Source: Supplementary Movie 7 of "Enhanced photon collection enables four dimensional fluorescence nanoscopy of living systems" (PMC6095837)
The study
The authors present MoNaLISA, a microscope that uses patterned light to switch reversibly switchable fluorescent proteins ON and OFF and read them out, and use it on living cells and tissues.

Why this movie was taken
It is one of the time-lapse examples. The file has no descriptive caption; from the text and the image it most likely shows living cultured rat hippocampal neurons with labelled actin. The probe is probably LifeAct fused to a switchable green fluorescent protein (rsEGFP2 or DronpaM159T; which one is unsure, as is the culture age). The single channel is shown in a black-blue-white colour scale, where brighter means more label. The large left panel is the full field, with two boxes, ROI I and ROI II; the right panels enlarge ROI I (top) and ROI II (bottom). There are 10 frames; the clock runs from 00:00 to 01:30, presumably min:s, so about 10 s apart. Scale bar 5 µm (large panel). No treatment is mentioned.

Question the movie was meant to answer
Does the distribution or shape of the labelled actin structures change over the recording, and if so where and how?

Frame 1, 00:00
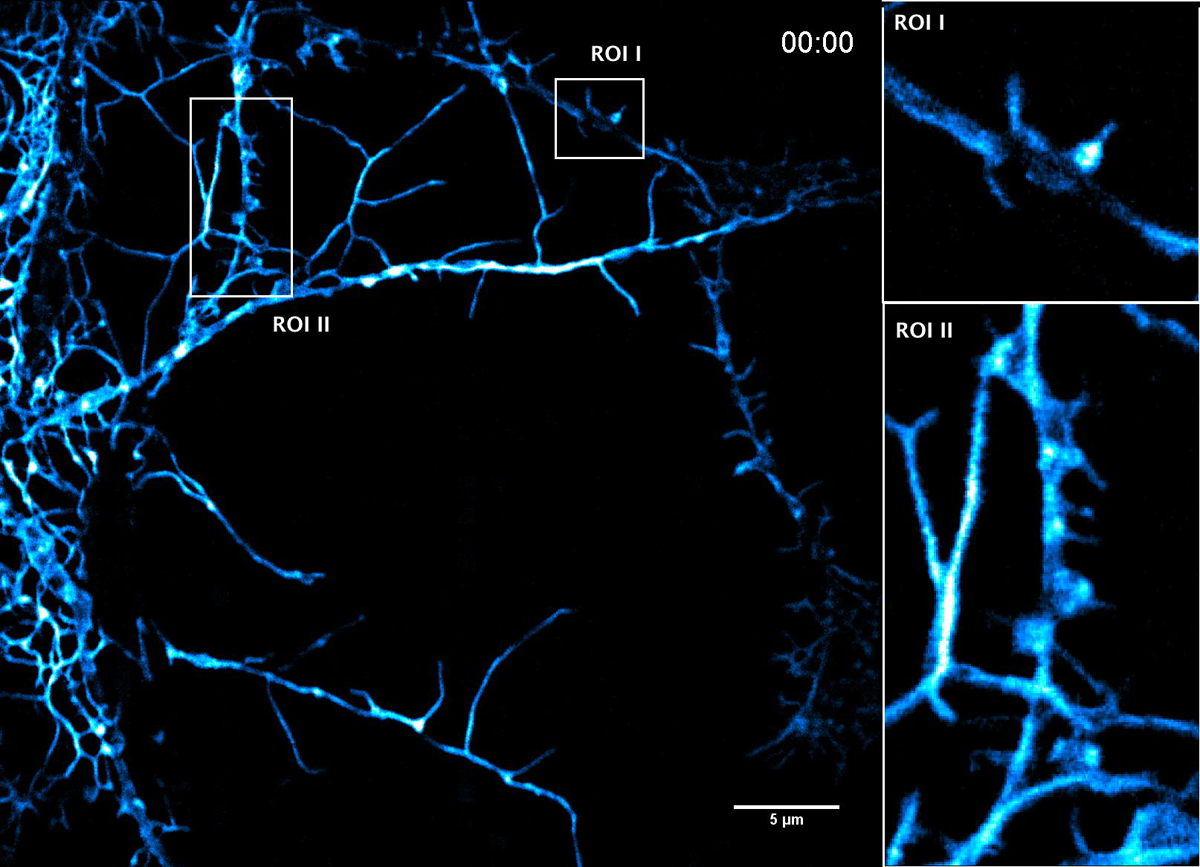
These neurons, probably rat hippocampal cells in culture, keep actin in distinct structures along their processes, as expected of an arbor that is still exploring and forming contacts. LifeAct, the probable probe, binds filamentous actin, so a brighter signal suggests more filaments, although process thickness and probe expression also contribute.

In other work, growth-cone filopodia contain tightly bundled parallel filaments, whereas dendritic filopodia also hold Arp2/3-branched and mixed-polarity filaments with myosin II (PMC9998662); how far bundling by fascin contributes there is debated (PMC13590087). Branched networks also fill spine heads and growth-cone veils. Polymerization at the tip, balanced against retrograde flow and disassembly, can extend or withdraw a protrusion within seconds to minutes. Ten frames over 90 s should therefore catch filopodial motility and local actin redistribution, but not the slower growth of whole branches.

At the start, a thick process bears a dense tangle of fine protrusions, while long neurites cross open substrate and send out slender side branches. Faint, splayed endings toward the far side resemble growth cones. In ROI I, a dim neurite carries thin filopodia and one actin-rich knob tipped by a fine extension, perhaps an immature spine or a branch starting point. In ROI II, a neurite bears a comb of short filopodia and broader swellings, beside a bright strand that may be tightly bundled actin or several overlapping neurites. One frame cannot show which of these are growing, retracting or stable.

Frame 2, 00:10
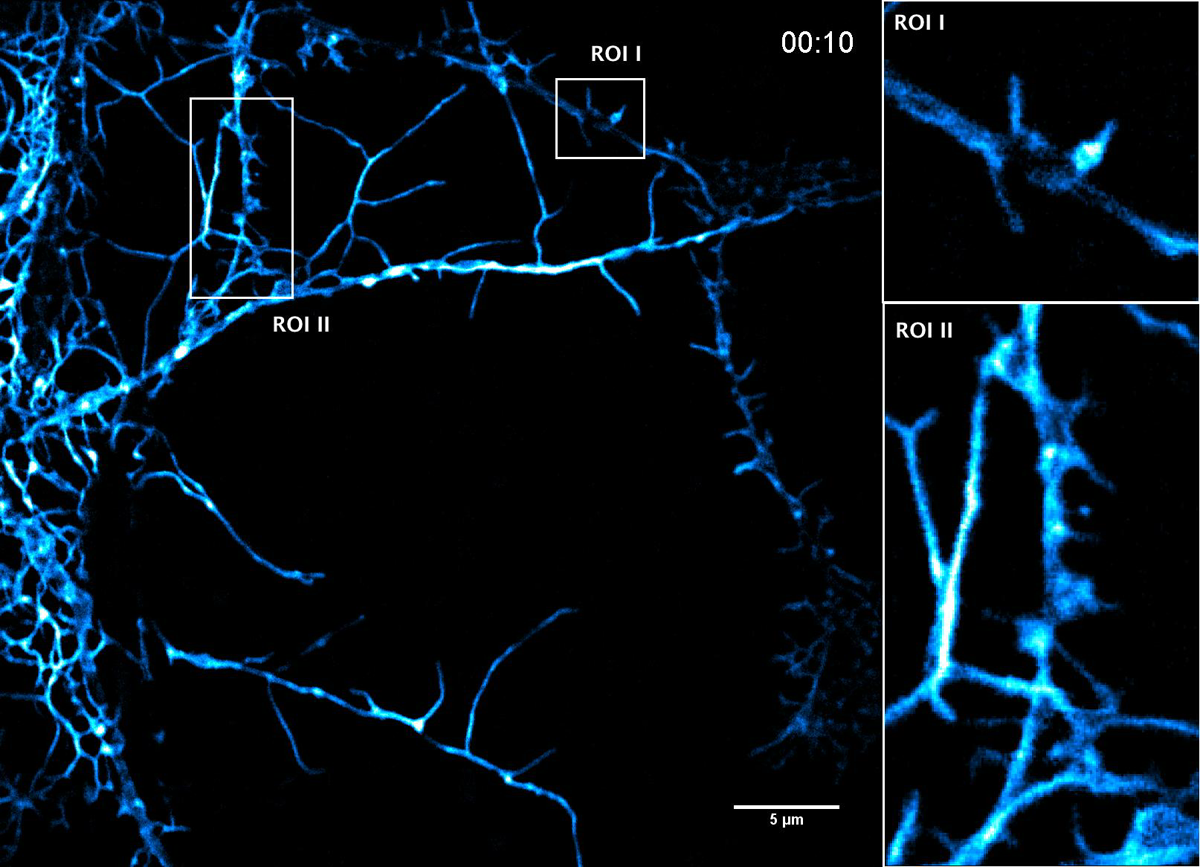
The neurons are already remodelling their fine protrusions while the main arbor holds its shape. In ROI I, the filopodium on the lower side of the neurite lengthens from about 0.65 to 1.0 µm in 10 s, or about 2 µm/min. That is well above the roughly 0.8 µm/min used elsewhere as the threshold for calling a dendritic filopodium motile (PMC9998662), and fits filament addition at the tip outpacing retrograde flow, although a protrusion swinging into focus could look similar. Its neighbour on the opposite side barely changes. The actin-rich knob becomes more tapered as its fine extension broadens at the base, so actin there is probably being rearranged.

In ROI II, the filopodium below the uppermost forked one also lengthens slightly, by about 0.1 µm. The broad swelling on the comb-bearing neurite loses its bright focus and becomes more diffuse without a drop in total signal, so actin is probably spreading within it. One short filopodium shows mainly as a dot, its stalk too faint to follow; this need not mean detachment. The bright strand and long neurites stay put, which shows a steady framework but not whether its filaments turn over.

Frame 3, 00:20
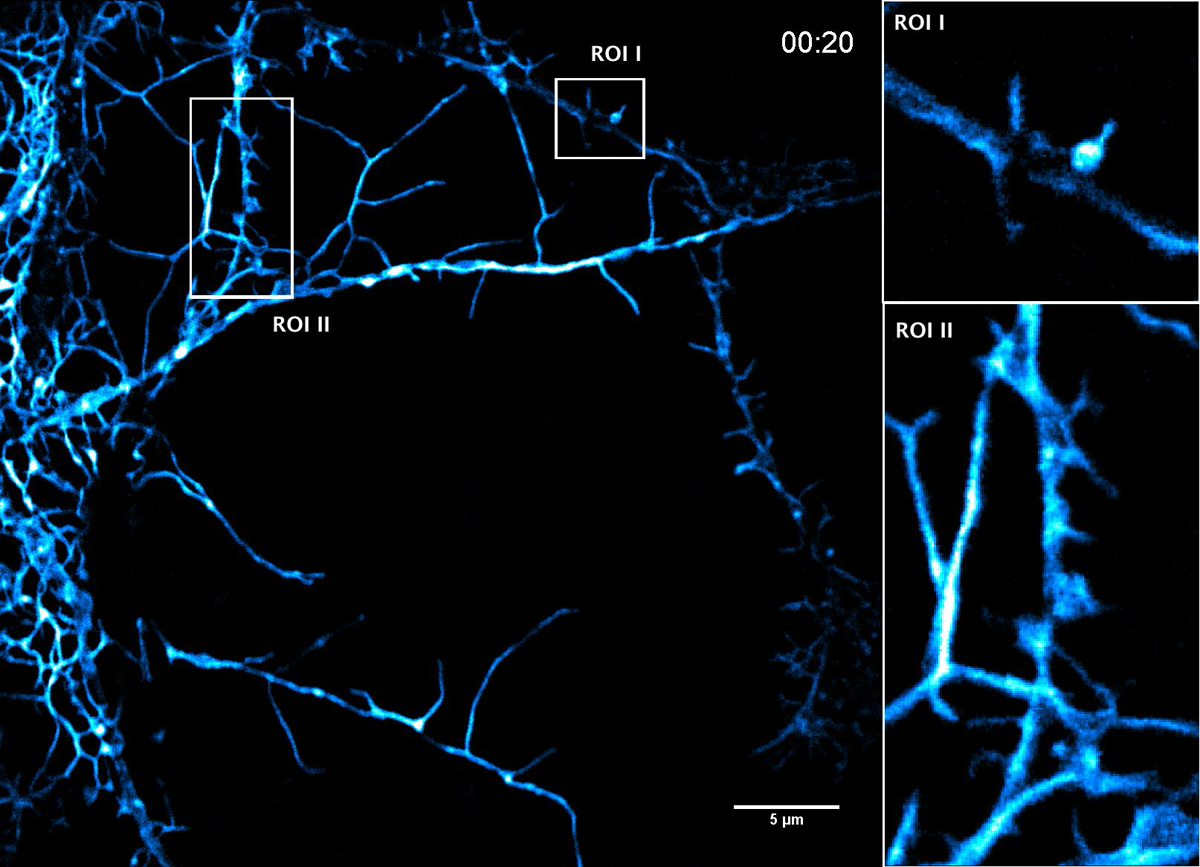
Actin in the small protrusions keeps being reorganised within seconds, and neighbours move in different directions. In ROI I, the knob's taper does not last: its actin is again a compact, round head with a thin extension, as if filaments spread into the extension's base and then withdrew or disassembled. Such reshaping is typical of branched actin in immature spines, though identity here remains a guess. The lower filopodium stops advancing; its tip stays at about the same distance while its shaft dims, so assembly may now roughly balance retrograde flow and disassembly, or the shaft may have left focus.

In ROI II, the isolated dot beside the comb-bearing neurite vanishes, fitting withdrawal or loss of that filopodium from focus. Just below, a neighbouring filopodium gains a brighter, wider base, suggesting local filament accumulation, while the swelling's fine extension shortens or fades. Above the lost dot, the filopodium below the forked one advances a further 0.1 µm, continuing its earlier growth. The bright strand and main neurites remain in place, so remodelling is local to individual protrusions.

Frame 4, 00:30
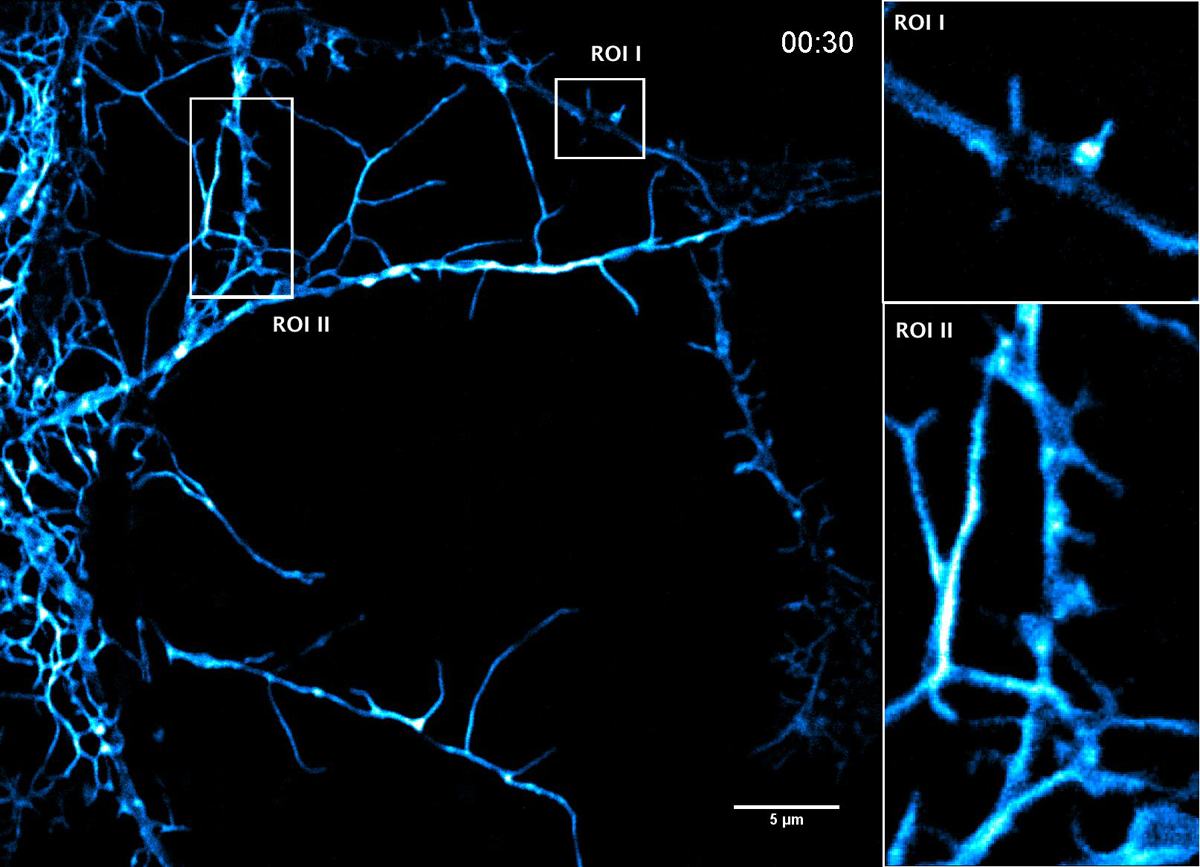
The lower filopodium in ROI I is losing visible actin, ending the advance seen earlier. Its shaft has faded and only a weak patch near the former tip remains, slightly closer to the neurite. The dimming noted 10 s ago therefore looks like the start of this loss, probably filament disassembly or withdrawal, though a shaft drifting out of focus would look similar. At the same time actin builds up in a patch on the neurite close to this filopodium's base, perhaps fed by filaments drawn back from it, although the movie cannot trace where that actin came from. The opposite filopodium and the knob's bright head persist, so label is not being lost generally. The base of the knob's extension broadens again.

In ROI II, the broad swelling draws into a narrower, more angular shape with a fine point, as if its branched network were contracting or turning over unevenly. The uppermost forked filopodium shortens by perhaps 0.2 µm, while the one below nearly keeps its length but its outer shaft brightens, consistent with local filament or probe gain. Neighbours on one neurite thus behave independently, pointing to local control, while the larger neurites largely hold their layout.

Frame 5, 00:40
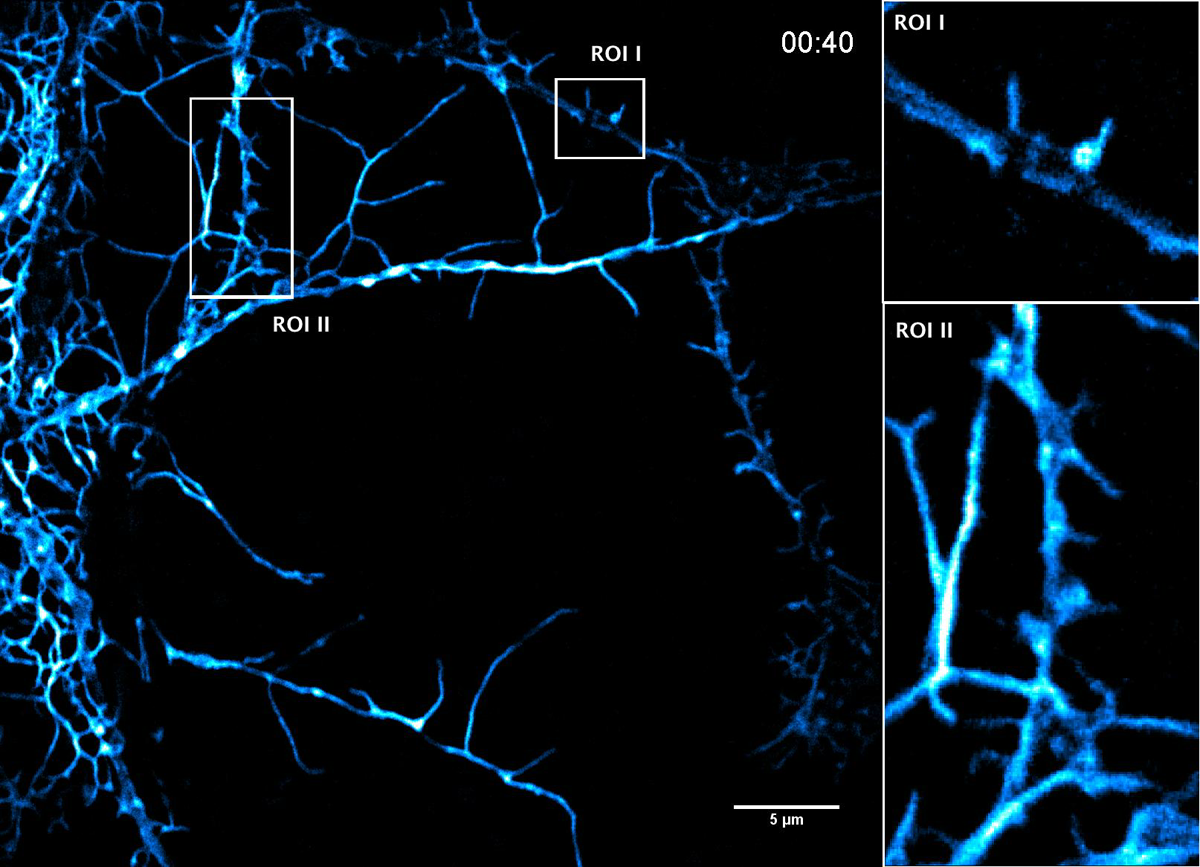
The lower filopodium in ROI I has almost vanished. Only a few faint specks of actin remain near its former tip, barely above background, which fits nearly complete withdrawal or disassembly, although loss of focus remains possible. The patch on the neurite beside its base stays bright, and the opposite filopodium keeps its length. The knob retains its head and extension, but the head dims slightly, perhaps through filament turnover; some bleaching could add to this.

In ROI II, the broad swelling begins to lose actin on the side next to the neurite, where signal falls by about half in 10 s, leaving a rounder, bright outer head with a fine sideways extension at its base. Because the head itself stays bright, actin is probably being cleared locally rather than the whole swelling collapsing or bleaching. The short filopodium above it and the longer one higher up both hold their lengths. Below, the end of the faint arched side process brightens while the thin strand linking it to its neighbour fades, so actin shifts along it without clear growth. The bright strand and main neurites stay in place, so turnover remains confined to small protrusions.

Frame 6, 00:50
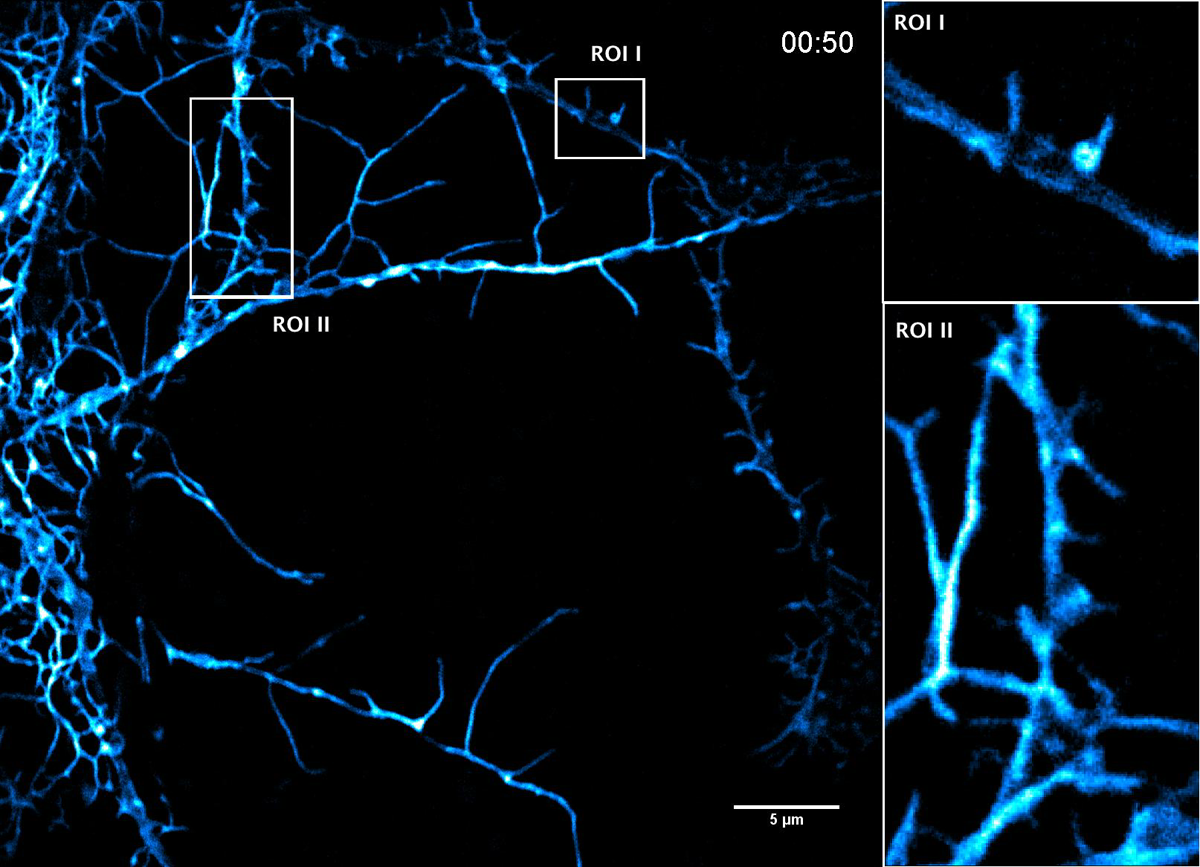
The last specks of the lower filopodium in ROI I are now gone, completing a loss that took about 30 s. This favours real withdrawal over brief defocus, since the opposite filopodium keeps its length and brightness. The knob becomes rounder and its head dims a little more, briefly showing a fainter centre, while its extension stays thin but creeps slightly further out.

Elsewhere actin is mostly redistributed within existing protrusions. In ROI II, the blunt protrusion just below the broad swelling forms a short finger that reaches perhaps 0.1 µm further from an already narrow base, though so small a change could also be a tilt through focus. The swelling turns from a rounded head into a wedge; its side next to the neurite stays poor in actin and its sideways extension persists. The longer filopodium higher up keeps its length but brightens at its root, suggesting local filament accumulation without tip advance. The short one between them also keeps its length, about 0.5 µm. The thin strand leading to the arched process below fades further, although the arch itself stays.

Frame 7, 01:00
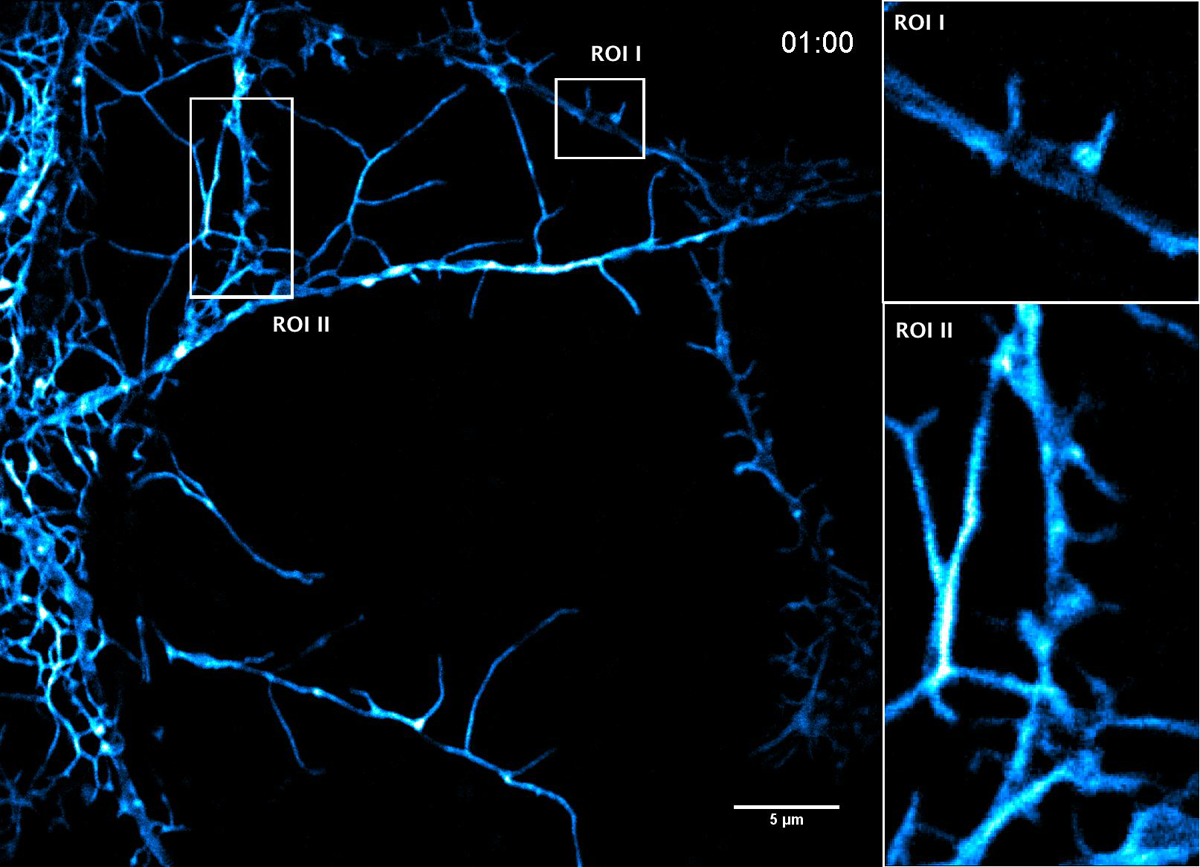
The short filopodium above the swelling in ROI II is now growing: it lengthens from about 0.5 to 0.8 µm in 10 s, or 2 µm/min, and curves at its end. Its path itself becomes longer, so bending alone cannot explain the change; filament assembly at the tip is the likely drive, although a tip coming into focus could contribute. The longer filopodium above it keeps its length. The finger below the swelling broadens at its base and draws back about 0.1 µm, so its extension did not last. The swelling spreads into a blunter wedge, still poor in actin beside the neurite, and keeps its faint side extension. The bright strand's upper junction shifts slightly, by less than 0.1 µm, toward the neighbouring neurite, while the rest of the arbor holds its layout.

In ROI I, the knob's head dims clearly, by about 15% in displayed brightness, while its extension fills into a continuous stalk and creeps outward. Actin may be moving from head to stalk, although separate loss and growth would look the same. The opposite filopodium keeps its length.

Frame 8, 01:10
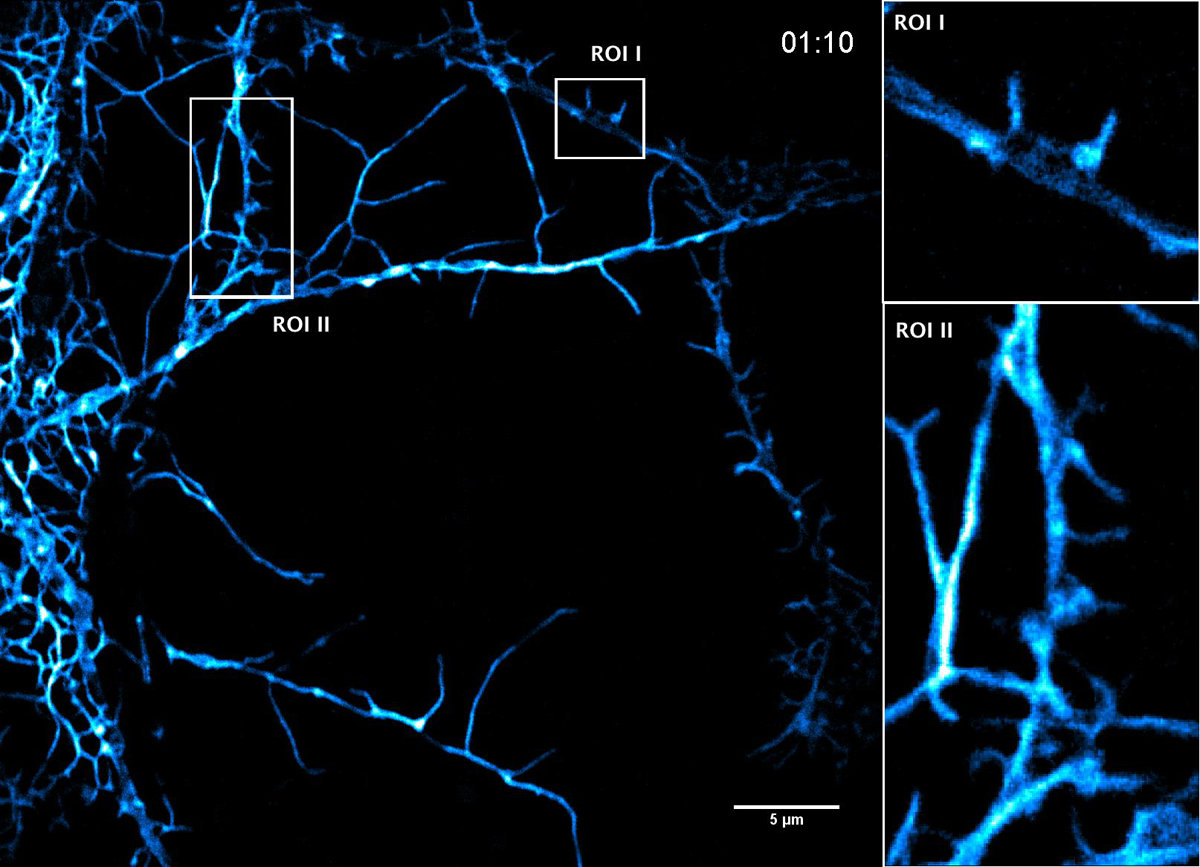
The short filopodium above the swelling in ROI II continues to grow, from about 0.8 to 1.0 µm, while the longer one above it nearly keeps its length. The uppermost forked filopodium regains some actin: its faint stalk brightens and its splayed tip becomes clearer, about 0.6–0.7 µm from the neurite. Renewed assembly along a surviving protrusion could explain this, but so could a return to focus. The arched side process farther down becomes more continuous again, as its thin link partly refills; this suggests fluctuating actin content or height rather than steady growth. The swelling becomes more ragged, with a dim zone still lying between its dense body and the neurite. The bright strand's upper part moves slightly closer to the neighbouring neurite, continuing its shift.

In ROI I, the actin patch on the neurite, close to where the lower filopodium once stood, brightens sharply. In hippocampal and other neurons, actin patches on the shaft commonly precede filopodia (PMC4381785), but none emerges here. The knob's head stays dim, its stalk continues to lengthen slightly, and the main arbor keeps its layout.

